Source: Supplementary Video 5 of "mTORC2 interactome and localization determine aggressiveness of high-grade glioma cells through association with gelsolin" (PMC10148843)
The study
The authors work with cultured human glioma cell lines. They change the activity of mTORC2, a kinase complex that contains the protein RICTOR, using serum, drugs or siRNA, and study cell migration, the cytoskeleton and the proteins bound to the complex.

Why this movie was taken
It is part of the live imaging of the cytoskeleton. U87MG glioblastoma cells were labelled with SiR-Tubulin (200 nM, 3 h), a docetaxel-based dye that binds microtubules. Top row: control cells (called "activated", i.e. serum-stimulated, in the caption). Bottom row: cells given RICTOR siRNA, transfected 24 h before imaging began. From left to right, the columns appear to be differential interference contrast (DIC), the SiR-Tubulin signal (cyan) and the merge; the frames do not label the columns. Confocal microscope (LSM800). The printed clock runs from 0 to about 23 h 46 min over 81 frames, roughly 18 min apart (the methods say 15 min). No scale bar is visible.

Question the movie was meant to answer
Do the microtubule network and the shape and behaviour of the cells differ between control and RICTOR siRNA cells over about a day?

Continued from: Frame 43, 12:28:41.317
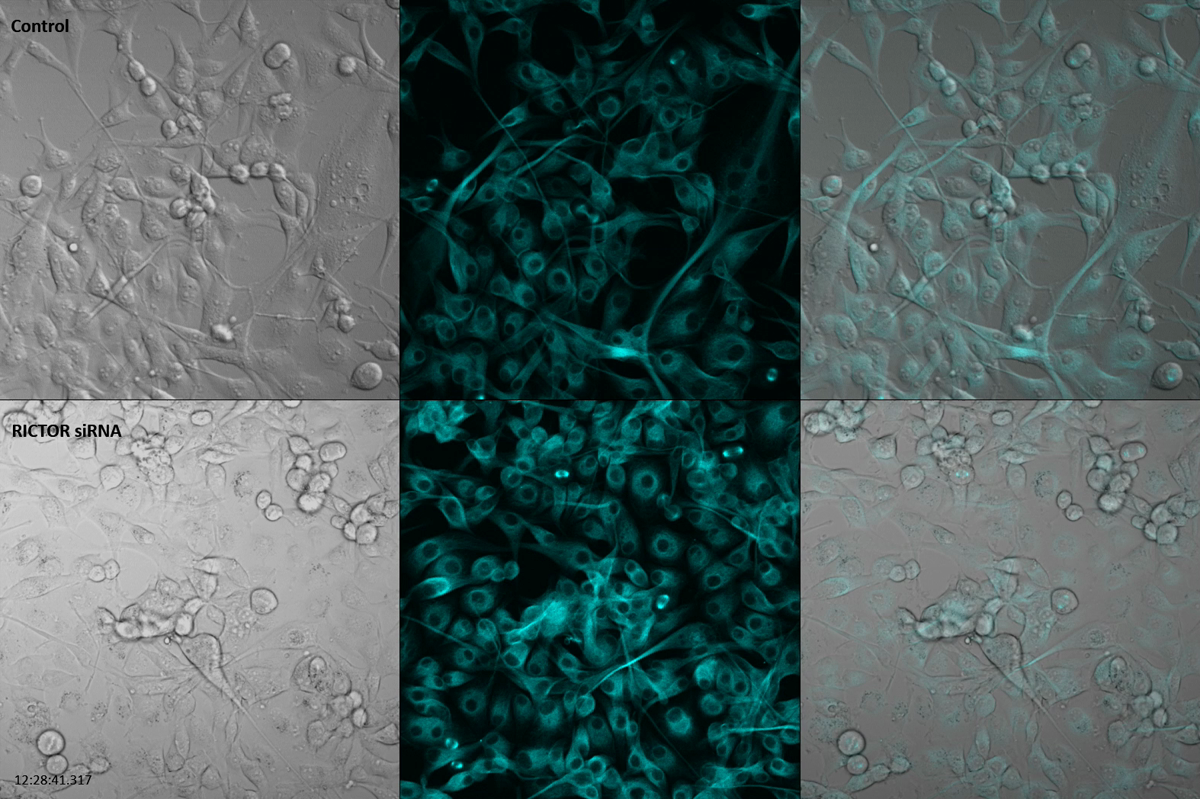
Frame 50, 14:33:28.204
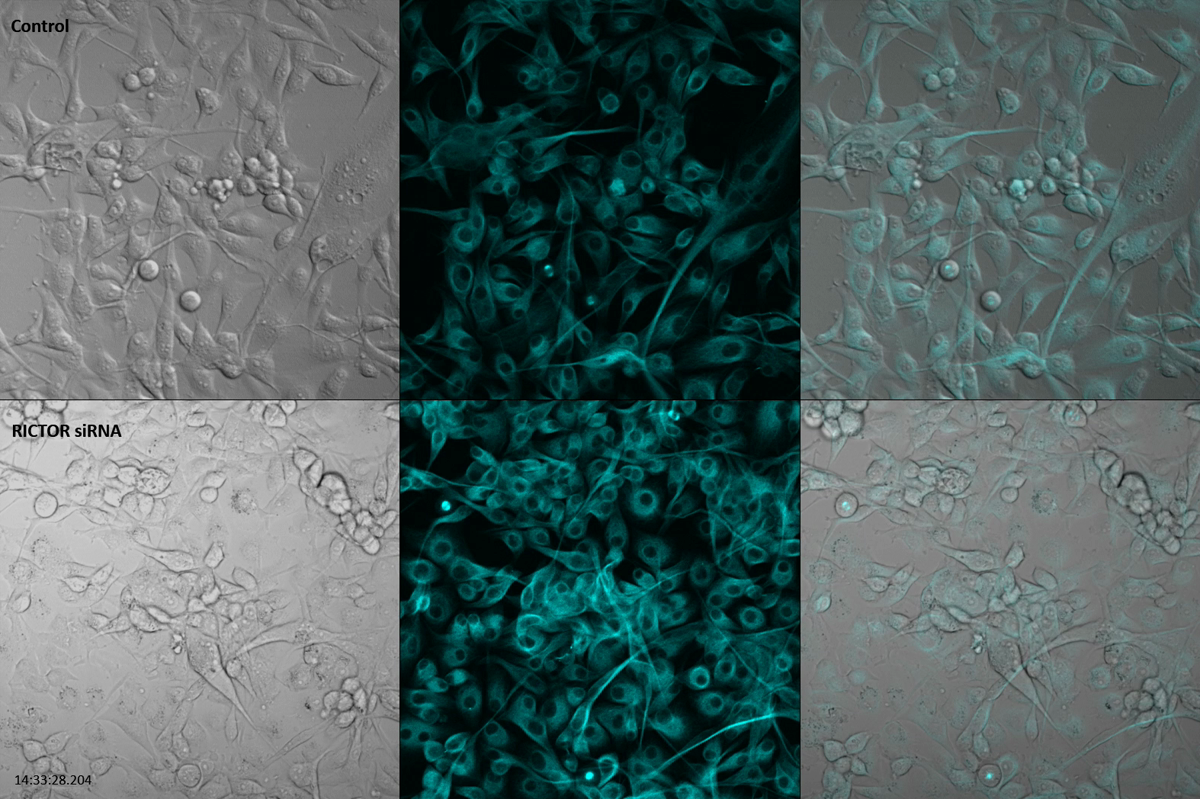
RICTOR siRNA cells are relaxing their raised cluster back into a spread layer. In DIC the steep, thick mass becomes flatter, with distinct polygonal cells, while its dense tubulin opens into broad, swirling arrays. The single long bundle joins other strands in a branching, tubulin-rich junction, so the tether is remodelled rather than lost. Contraction here is therefore largely reversible, probably through renewed adhesion and spreading, although part of the adjoining gap remains open.

Mitosis continues in this culture. Beside the cluster, a bright spot becomes paired half-spindles within one interval. Farther away, a bipolar spindle elongates into a thin line by 13:57 and then disappears, consistent with a central spindle during mitotic exit. Two other rounded cells are brightly labelled now.

Control cells also refill their arched space with elongated cells, mostly between about 13:40 and 14:33, while their row of round cells bunches into a cluster. A broad cell extends a long tapered process nearby. Both cultures can therefore reverse gaps.

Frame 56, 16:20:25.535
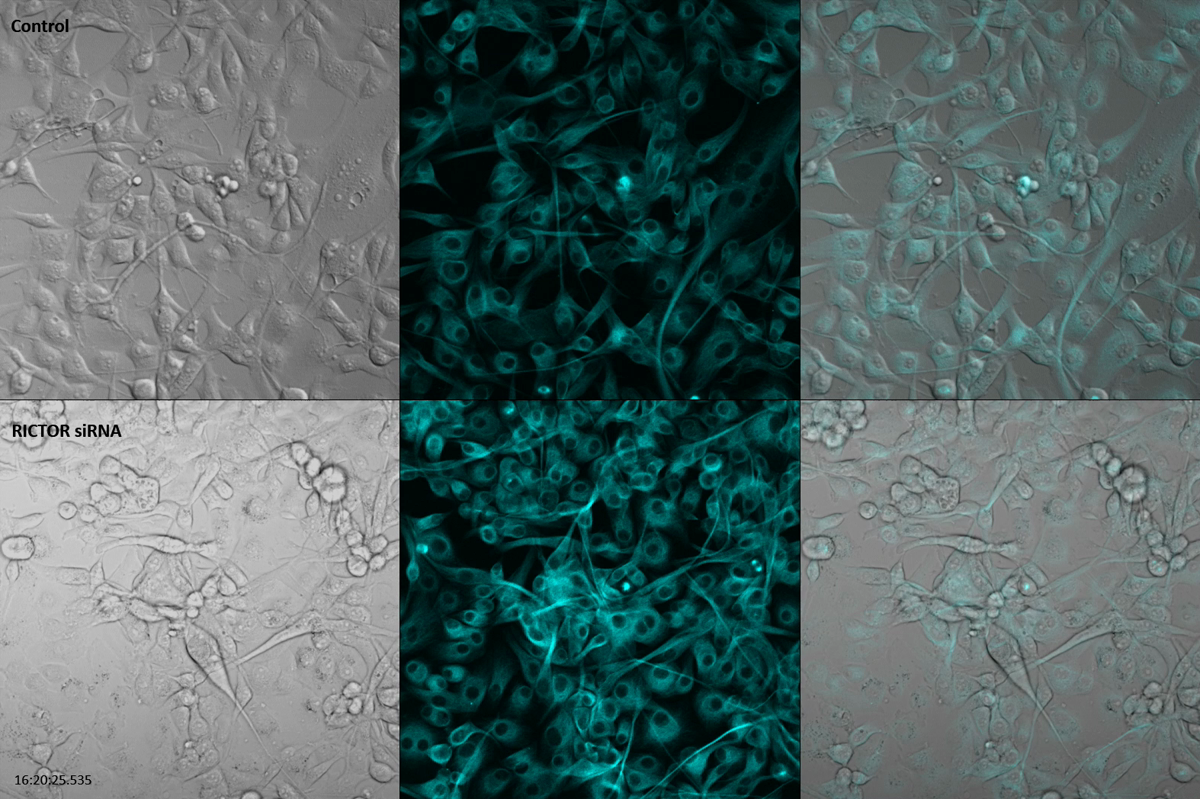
RICTOR siRNA cells are putting the central cluster back under tension rather than continuing to flatten. Its swirling tubulin is reorganized, mostly by about 15:27, into straight bundles that fan out to neighbours, one converging on a bright junction above. In DIC a cell stretches into a long spindle along the cluster's upper edge, and rounded cells sit on top, though the mass itself rises little. Straightened bundles in a mass of steady height would fit actomyosin pulling against shifting adhesions, though neither is labelled.

Mitosis continues in this culture: beside the cluster, a compact spindle at 14:51 shows two half-spindles by 15:09 and loses its bright signal by 15:44. Another goes from a compact spot to two separated spots in the last interval.

Control cells spread: the bunched round cells flatten or elongate, and neighbours enter the open space beside the giant cell. One beaded control body stays tubulin-bright throughout and looks more like a blebbing, dying cell than a mitosis.

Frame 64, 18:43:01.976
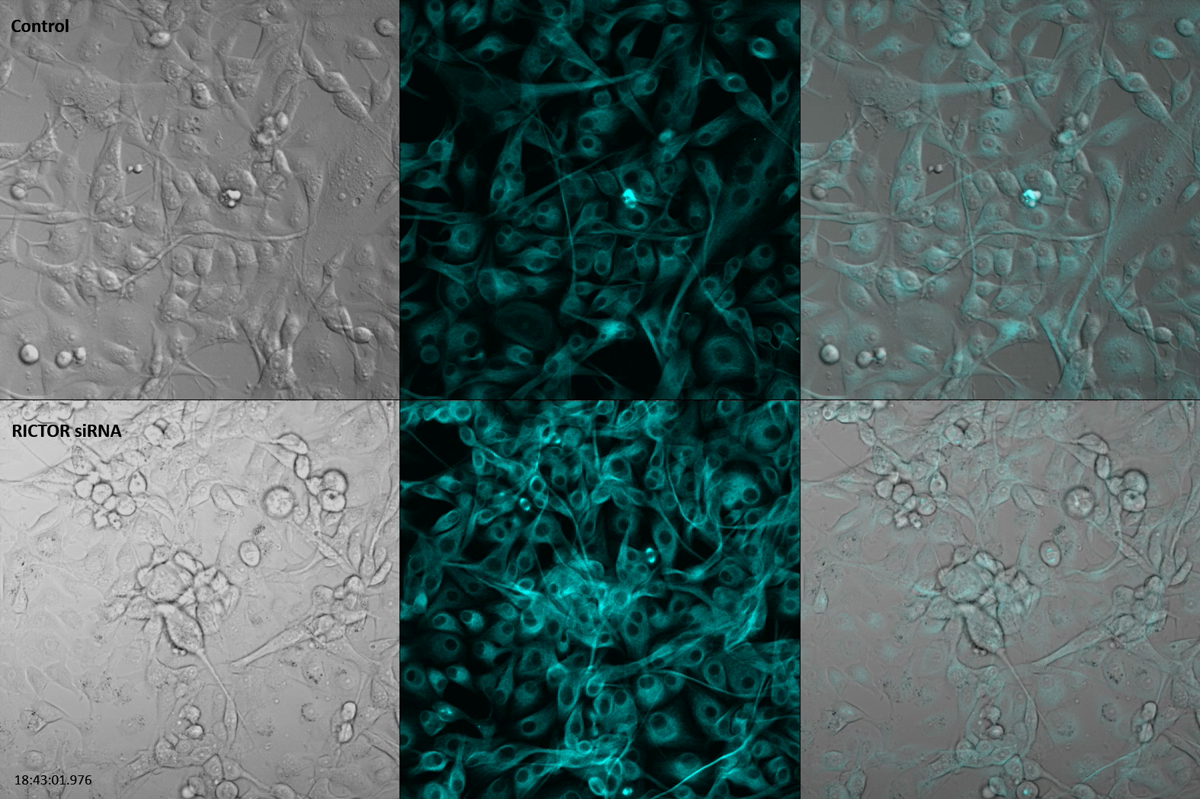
RICTOR siRNA cells are drawing the central cluster into a rounder, raised, lobed mass, while its tubulin changes from straight cables to shorter arrays that splay outward. The long spindle cell along its upper edge is no longer recognizable by about 17:13, and the bright junction above is dispersed. Tension may have shifted to other attachments; a tapered cell still anchors the lower side.

Division continues in this culture. The bright spots seen earlier beside the cluster and farther out are gone by 17:13, and a new mitotic cell near the cluster, bright from 18:07, shows two half-spindles at 18:43.

In control, a gap appears beside the giant-cell strand between about 16:56 and 17:13 and then persists, and the thick strand splays into several bundles meeting at its border, suggesting redistributed load. A spindle beside it fades within about an hour, and a rounded cell with paired half-spindles becomes a doublet in the last interval. The beaded control body stays bright for over two more hours, supporting cell death rather than mitosis.

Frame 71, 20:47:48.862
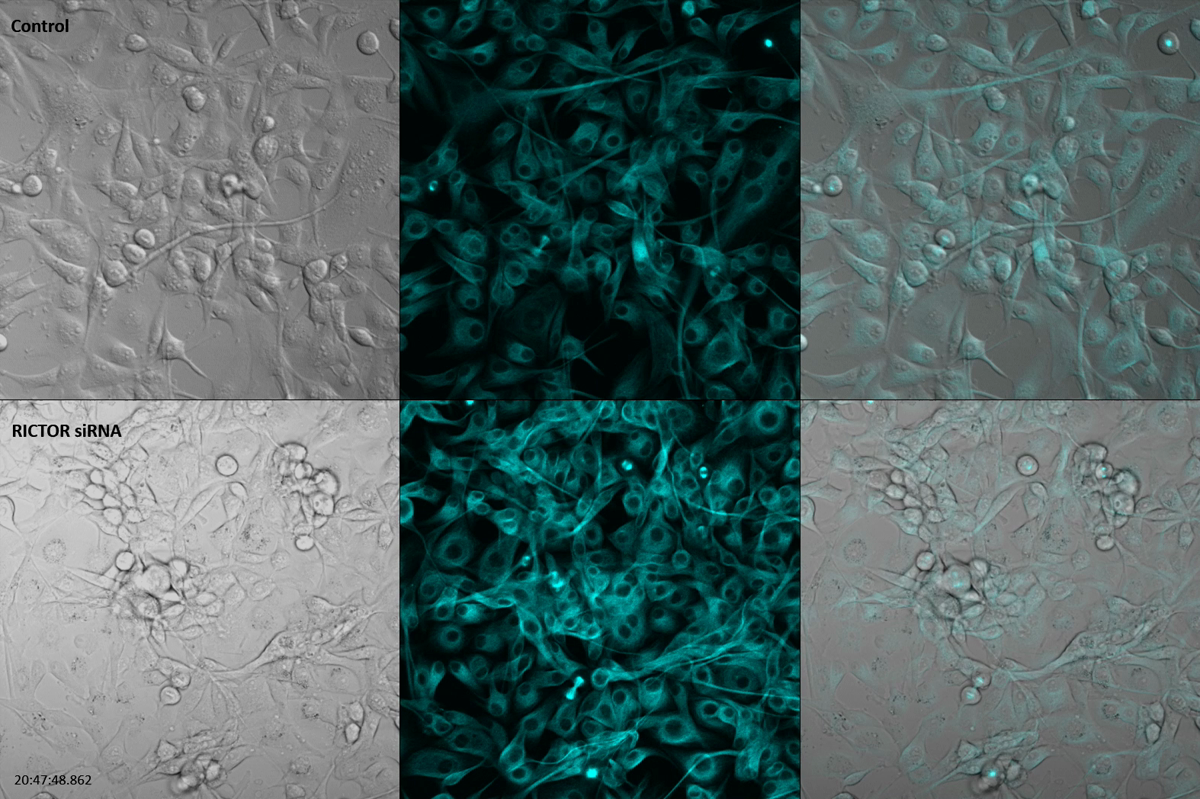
RICTOR siRNA cells keep their central cluster raised while changing how it is held. The tapered cell that anchored its lower side has drawn its body up into the mass by about 19:18, trailing a thin straight fibre still visible at 20:12, probably a retraction fibre. The mass stays thick and refractile in DIC, with small rounded cells around its edge, so it is not flattening. Its tubulin splays into wider arrays, while nearby cells align processes into a broad band of bundles, so tension has probably shifted again as attachments changed.

Cytokinesis is clear in both cultures. Below the siRNA cluster, a large round cell has widely separated half-spindles at 20:12 and has probably split in two by 20:29. A neighbour has two small tubulin foci at 20:12, probably spindle poles, and a bipolar spindle at 20:29. By 20:47 it is a doublet spanned by a tubulin dumbbell, probably late central-spindle microtubules held together as the furrow closes. A control doublet shows a similar dumbbell. Elsewhere, an siRNA cell goes from a compact spot at 20:12 to half-spindles by 20:29, still present at 20:47, while a control spindle visible at 20:12 and 20:29 is gone.

Control cells draw back further from their gap, which roughly doubles in area. A cell with several pointed processes now sits beside it, and the tubulin-bright cell at its border elongates and moves away. The beaded body dims mostly after 19:54, consistent with late breakdown of a dying cell, though focus could contribute.

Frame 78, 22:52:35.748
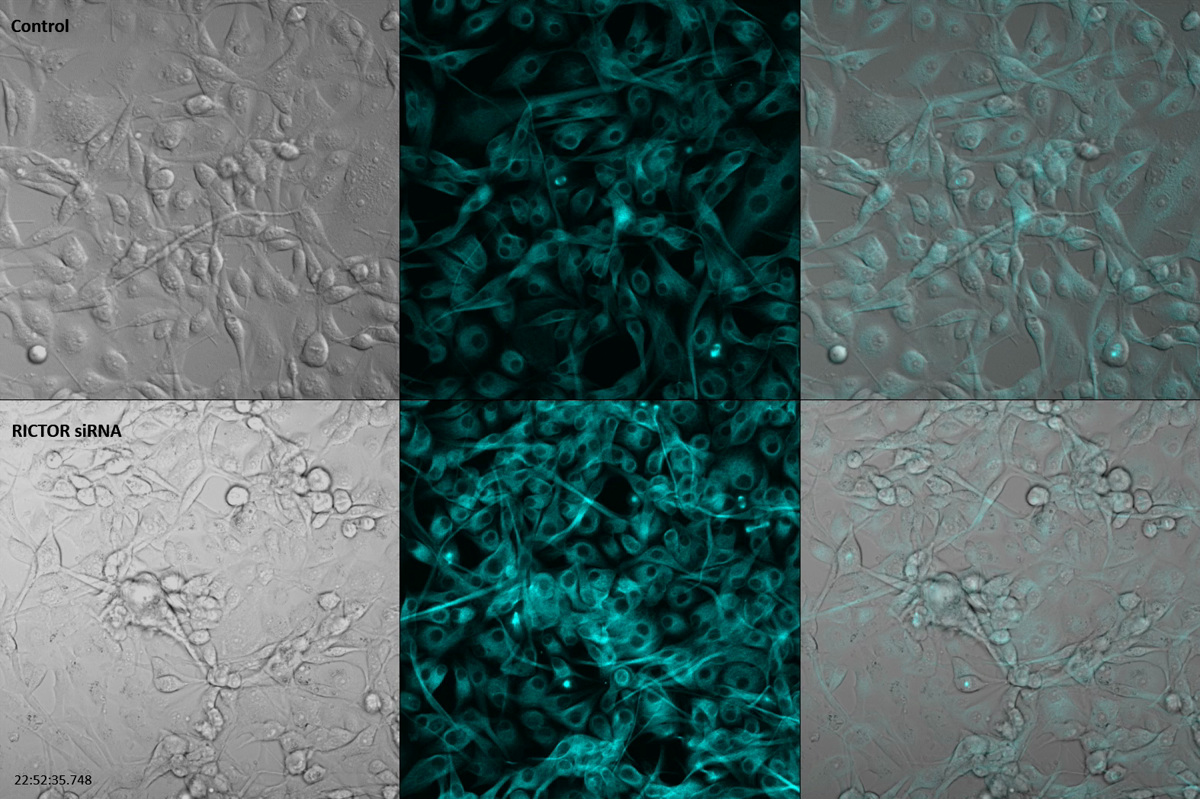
RICTOR siRNA cells are linking their central cluster to neighbouring groups through tensed cords. By about 21:59 a strand of cells runs from the cluster to a new junction, where the aligned band below converges; by 22:52 another branch reaches the lower group. Tubulin bundles on the cluster's opposite side straighten and brighten. Actomyosin contraction probably pulls cells into line, with microtubules following these elongated shapes, while the cluster itself stays raised.

One siRNA cell shows mitotic progression clearly: a compact spindle at 22:16, two half-spindles at 22:34, and an end-capped bar at 22:52, probably a central spindle. The earlier dumbbell has narrowed to a thin, bright thread by 21:05, still there at 21:23, probably the midbody that links daughters until they separate.

In control, the cell with pointed processes beside the gap was probably rounding for mitosis, since a bipolar spindle occupies its position at 21:05. The gap is largest at about 21:23, then shrinks to less than half that area by 21:59 and becomes smooth-edged as cells move in. Nearby processes converge on the tubulin-bright cell that had left the gap border. Another control cell now has paired half-spindles.

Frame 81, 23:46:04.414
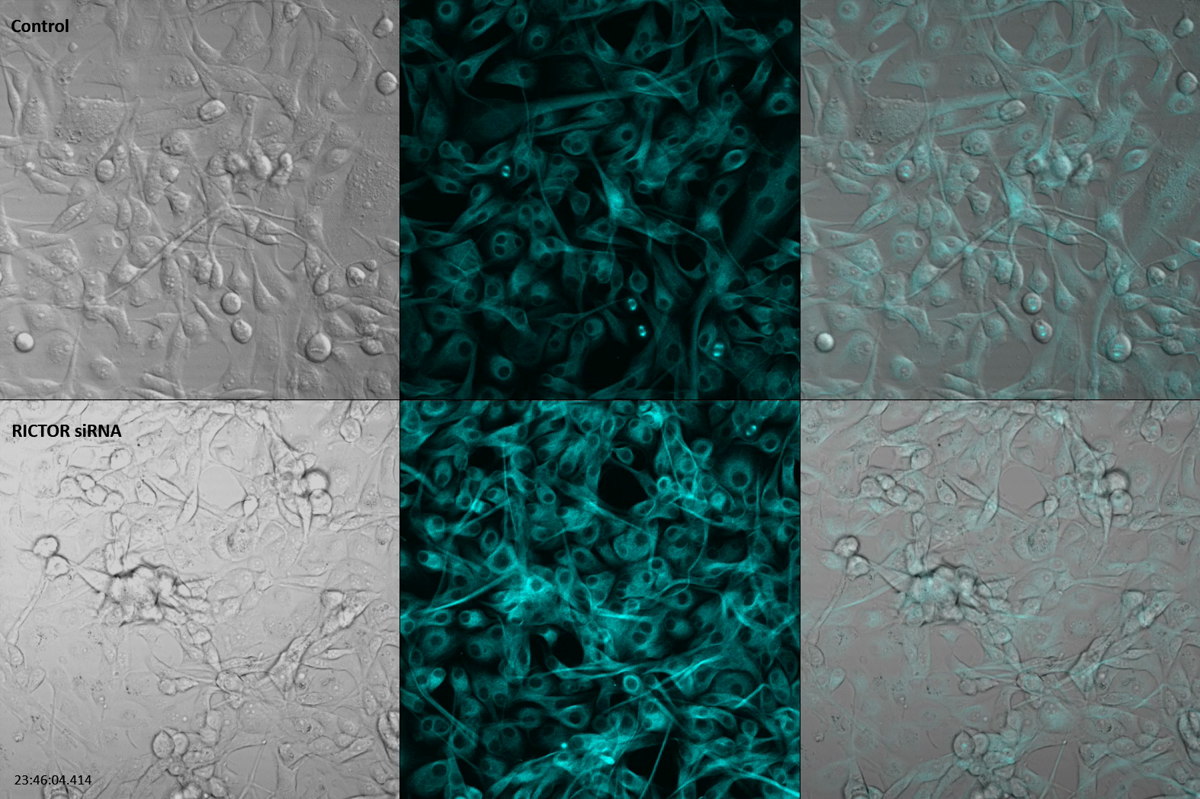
RICTOR siRNA cells are still dividing as the movie ends. Beside the cluster, a tapered cell rounds up, its compact tubulin spot grows into two half-spindles by 23:28, and a doublet sits there by 23:46. Below the cluster, another compact spindle becomes half-spindles by 23:10 that have moved apart by 23:28, when DIC shows a doublet. In control, one bipolar spindle persists for at least 54 min, probably awaiting anaphase, while three other cells now have bright spindles, two of them at the rim of the gap.

The siRNA cords linking the cluster to its neighbours proved short-lived. The strand loosens by 23:10, the lower branch breaks up, and a new gap opens under the contracted cluster, so traction is probably being redistributed again. Control cells do not close their smooth-edged gap, which changes little in area and is still open at the end.

Over the day, both cultures kept interphase arrays, divided, moved and opened and closed gaps. The siRNA cells looked more compact and clustered, but greater crowding (cells cover about four fifths of that field now, against three fifths in control) and unshown knockdown prevent attributing that to RICTOR loss.

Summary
U87MG cells crawl and divide by repeatedly rebuilding one tubulin pool: perinuclear arrays and process-filling bundles in interphase, compact spindles in mitosis. At 0 h, control cells were sparse and often elongated, while RICTOR siRNA cells were crowded and mostly compact. Both cultures were dividing by 01:11 and still at 23:46. Many spindles changed or resolved within 18–54 min. siRNA cells showed probable central spindles (08:54, 22:52) and tubulin dumbbells between daughters (01:29, 20:47), the last narrowing to a thread that was probably a midbody (21:05).

Both populations also rearranged collectively. siRNA cells opened one gap by 05:38 that later shrank, and a second across the field that was largest near 10:06 and largely refilled by 12:28. Their central cluster was contracted by 10:41, flattened by 14:33, rounded up again by 18:43 and stayed raised to the end while its attachments were rebuilt. Control cells opened and refilled a central space (12:28–14:33). A second control gap appeared by 17:13, was largest near 21:23, then shrank but was still open at 23:46. Probably, actomyosin pulls against changing adhesions while microtubules align along stretched cells, but neither actin nor adhesions were labelled.

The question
The movie answers partly. Early frames (0 and 05:38) show a real difference: control cells are more elongated and branched, siRNA cells more compact. Later (12:28–23:46), siRNA cells form raised clusters and dense, converging tubulin bundles, whereas control cells form a more even layer, though with bundles and some clumps of their own. Many siRNA cells also elongate, so the shape contrast weakens as control becomes more crowded. Interphase networks, spindles, division and migration persist in both. In other work, RICTOR siRNA in U87vIII glioblastoma cells lowered AKT and filamin A phosphorylation and left actin filaments thin and disordered (PMC4489161), so an indirect effect on shape is plausible. This movie cannot attribute the differences to RICTOR. Density differs throughout: cells cover about half the siRNA field and a third of the control field near the start, about four fifths and three fifths near the end. Only one field per condition is shown, knockdown is not shown, and control cells are not stated to have received non-targeting siRNA.

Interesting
First, the siRNA cluster contracts, flattens and contracts again (10:41, 14:33, 18:43), then stays raised while cords form and break (22:52, 23:46). This could reflect tension building until adhesions yield. I am confident of the one flattening, not of a rhythm. Density-matched cultures with traction-force imaging, paxillin labelling and myosin inhibition would test it.

Second, a multinucleated control cell appears to extend a thick tubulin strand that lasts for hours (curved by 03:51, clear at 12:28, splayed by 18:43). It could be a load-bearing process or resemble the tumour microtubes that connect glioma cells into networks (PMC10847113). Continuity with the cell is moderately certain, function speculative. A membrane label, laser cutting and calcium imaging would help.

Third, long tubulin bundles occupy modestly more of the labelled area in siRNA cells after about 07:25, and SiR-Tubulin signal within covered areas rises by about 40% over the day, while control shows neither rise. Tension, crowding with cells piled up, RICTOR loss, display scaling or the taxane-based dye could cause this. The change is moderate, its cause unknown. Non-targeting siRNA, RICTOR rescue and a genetically tagged tubulin without SiR dye would separate these.

